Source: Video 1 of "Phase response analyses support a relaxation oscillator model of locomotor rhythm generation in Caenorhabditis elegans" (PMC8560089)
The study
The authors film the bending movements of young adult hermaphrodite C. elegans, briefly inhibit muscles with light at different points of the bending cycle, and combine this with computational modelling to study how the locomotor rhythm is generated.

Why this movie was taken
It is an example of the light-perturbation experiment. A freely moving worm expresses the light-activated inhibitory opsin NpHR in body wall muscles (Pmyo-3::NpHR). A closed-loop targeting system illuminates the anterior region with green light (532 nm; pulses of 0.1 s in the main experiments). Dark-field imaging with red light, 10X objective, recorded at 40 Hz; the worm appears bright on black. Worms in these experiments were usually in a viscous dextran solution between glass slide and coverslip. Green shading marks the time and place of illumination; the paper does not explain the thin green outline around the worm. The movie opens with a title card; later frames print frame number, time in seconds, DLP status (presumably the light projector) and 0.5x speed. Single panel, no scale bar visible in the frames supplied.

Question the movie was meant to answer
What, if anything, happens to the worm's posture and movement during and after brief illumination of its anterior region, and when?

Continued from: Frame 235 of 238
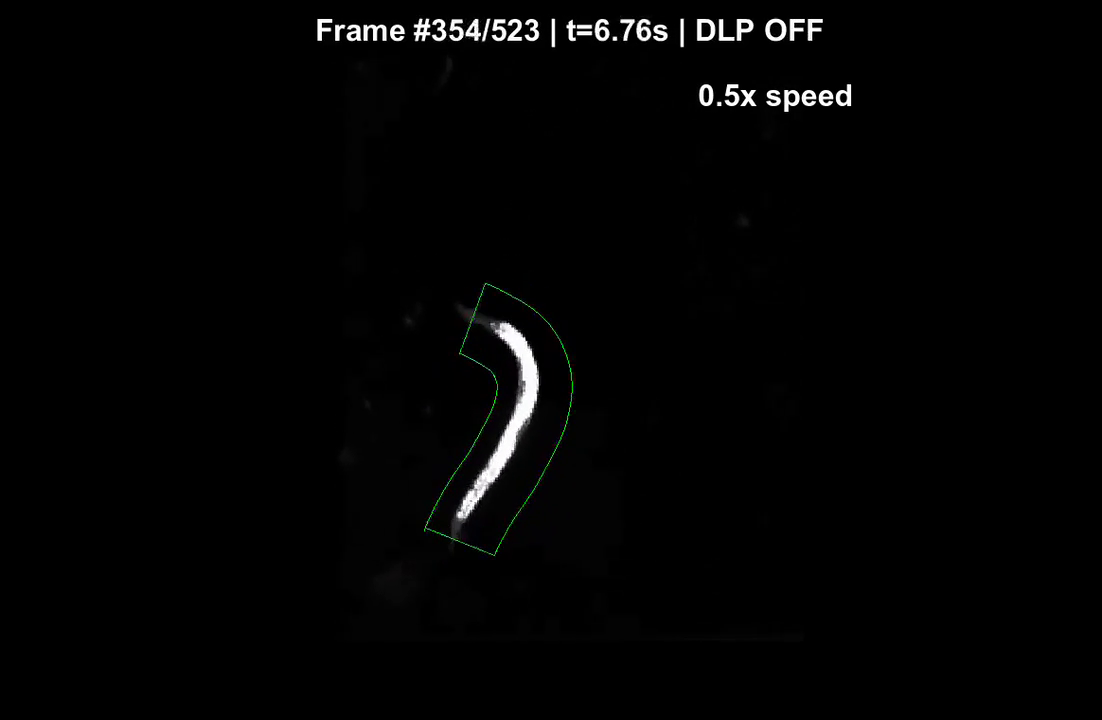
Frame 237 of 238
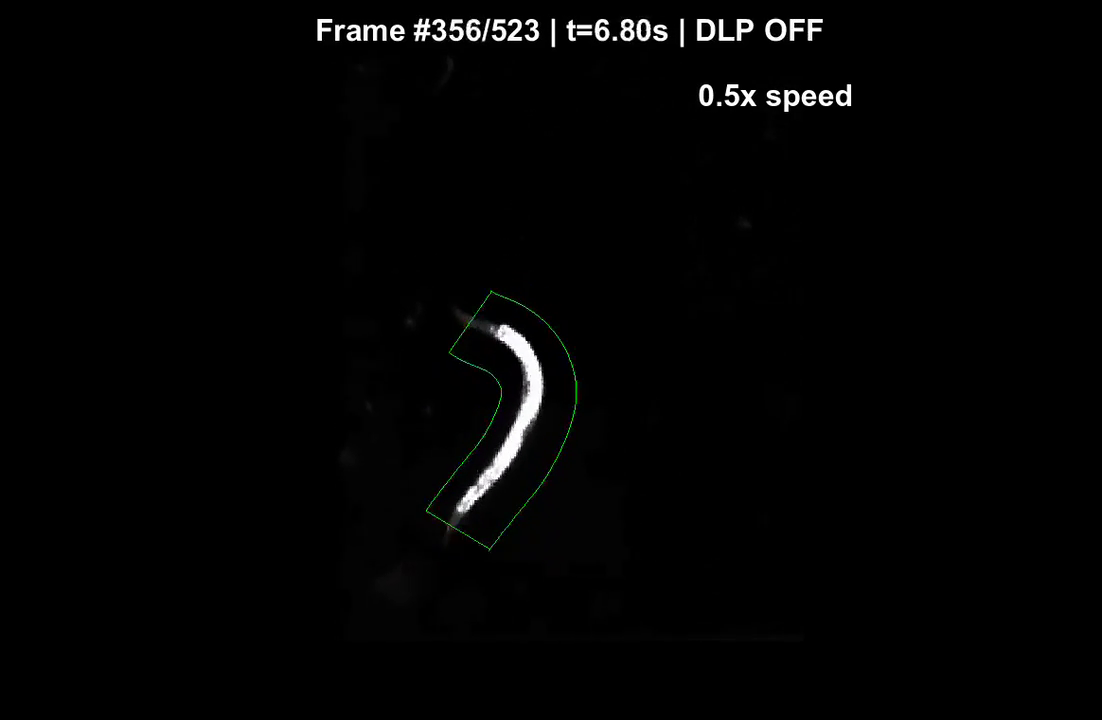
The worm lets the last of the previous half-cycle leave at its tail while the newer bend keeps deepening through the anterior third. Over just 0.04 s the tail tip, which still curved the old way, swings nearly into line with the posterior body, which itself is only beginning to curve the new way, so the worm is strongly bent in front and almost straight behind. Muscle near the tail has probably lost its earlier bias, and viscous drag lets the curvature fade only gradually.

At the head, the very end of the faint tip still points slightly outward, but it looks much the same throughout. The switch it may announce is later than the baseline rhythm would predict, but its completion cannot be timed here.

The projector has stayed off since about 5.13 s, and the worm has kept alternating and passing bends tailward. The inhibition was brief and reversible, while its apparent delay, 0.1 to 0.2 s at first and about 0.25 s over the later bends, was never recovered. That fits a rhythm generator sensitive to muscle output or posture, but slower cycling after the pulse shares in it, and many pulses at different phases are needed to tell them apart.

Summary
Cholinergic motor neurons excite muscle on one side of the worm while driving GABAergic relaxation opposite, according to other work, and sensed curvature may help time the alternation. From 3.91 s to 5.00 s this worm switches bending side at its head about every 0.45 to 0.5 s and passes each bend tailward, a full cycle of about 0.94 s. Light reaches roughly the first 10 to 25% of the body behind the head tip between 5.00 and 5.02 s and is off by 5.13 s, just after a spontaneous head switch has begun. The anterior third unbends at close to the pace of an unlit switch, but the head tip loses its outward tilt and the neck then stays nearly straight instead of reversing. A shallow counter-bend appears by 5.38 s. The unlit midbody and posterior straighten on their original schedule, near 5.40 and 5.54 s, so head and body briefly fall out of step. The late bend then fills the worm as one deep C by 5.69 s, and the midbody holds it for about 0.7 s instead of 0.43 s. Head switches follow at about 5.86 and 6.43 s, and normal front-back opposition is back by 6.05 to 6.61 s. Inhibition is reversible, but bending is about 0.1 to 0.2 s late after the pulse and about 0.25 s late by 6.6 s.

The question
Brief anterior inhibition stalls a head switch that was under way: the neck takes about 0.37 s to pass from one side to the other, against 0.15 to 0.20 s in unlit switches before and after. The unlit body first keeps its timing, then takes on the delay half a cycle later. The movie answers clearly for the stall and the recovery (frames 128 to 159); the unbending itself cannot be credited to light, because it began before. It answers only partly for the rhythm. The delay rests on matching later bends (frames 180 to 237) to baseline ones (frames 62 to 128), and half-cycles after the pulse are also longer (about 0.53 s against 0.45 s in the anterior). With one pulse, one worm, few cycles and no unlit control, a phase delay cannot be separated from slower cycling or natural variation.

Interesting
1. The head tip tilts outward before the neck unbends (from about 4.45, 4.95 and 6.15 s). The most anterior muscles may switch first and lead the rhythm. I am fairly sure of the tilt, but its cause is unknown. Calcium imaging of head muscle and motor neurons with high-resolution curvature tracking would test this.

2. The never-lit body keeps time for half a cycle without a normal head bend, then curls to about twice its usual posterior bend near 5.97 s. Other work finds that posterior segments can generate their own rhythm when anterior muscle is inhibited [PMC5780042], which would fit, but passive straightening or ordinary variation could too. I have moderate confidence in the timing and low confidence in the cause. Averaging curvature maps across pulses, with opsin-inactive controls, would decide.

3. The worm swims forward slowly: surrounding specks drift tailward together by nearly a fifth of a body length between 4.56 and 6.80 s, about 0.08 body lengths per cycle, while the worm stays nearly centred. That would mean substantial slip. I am moderately confident, because the specks could drift with the fluid. Stage coordinates and tracer beads would test it.

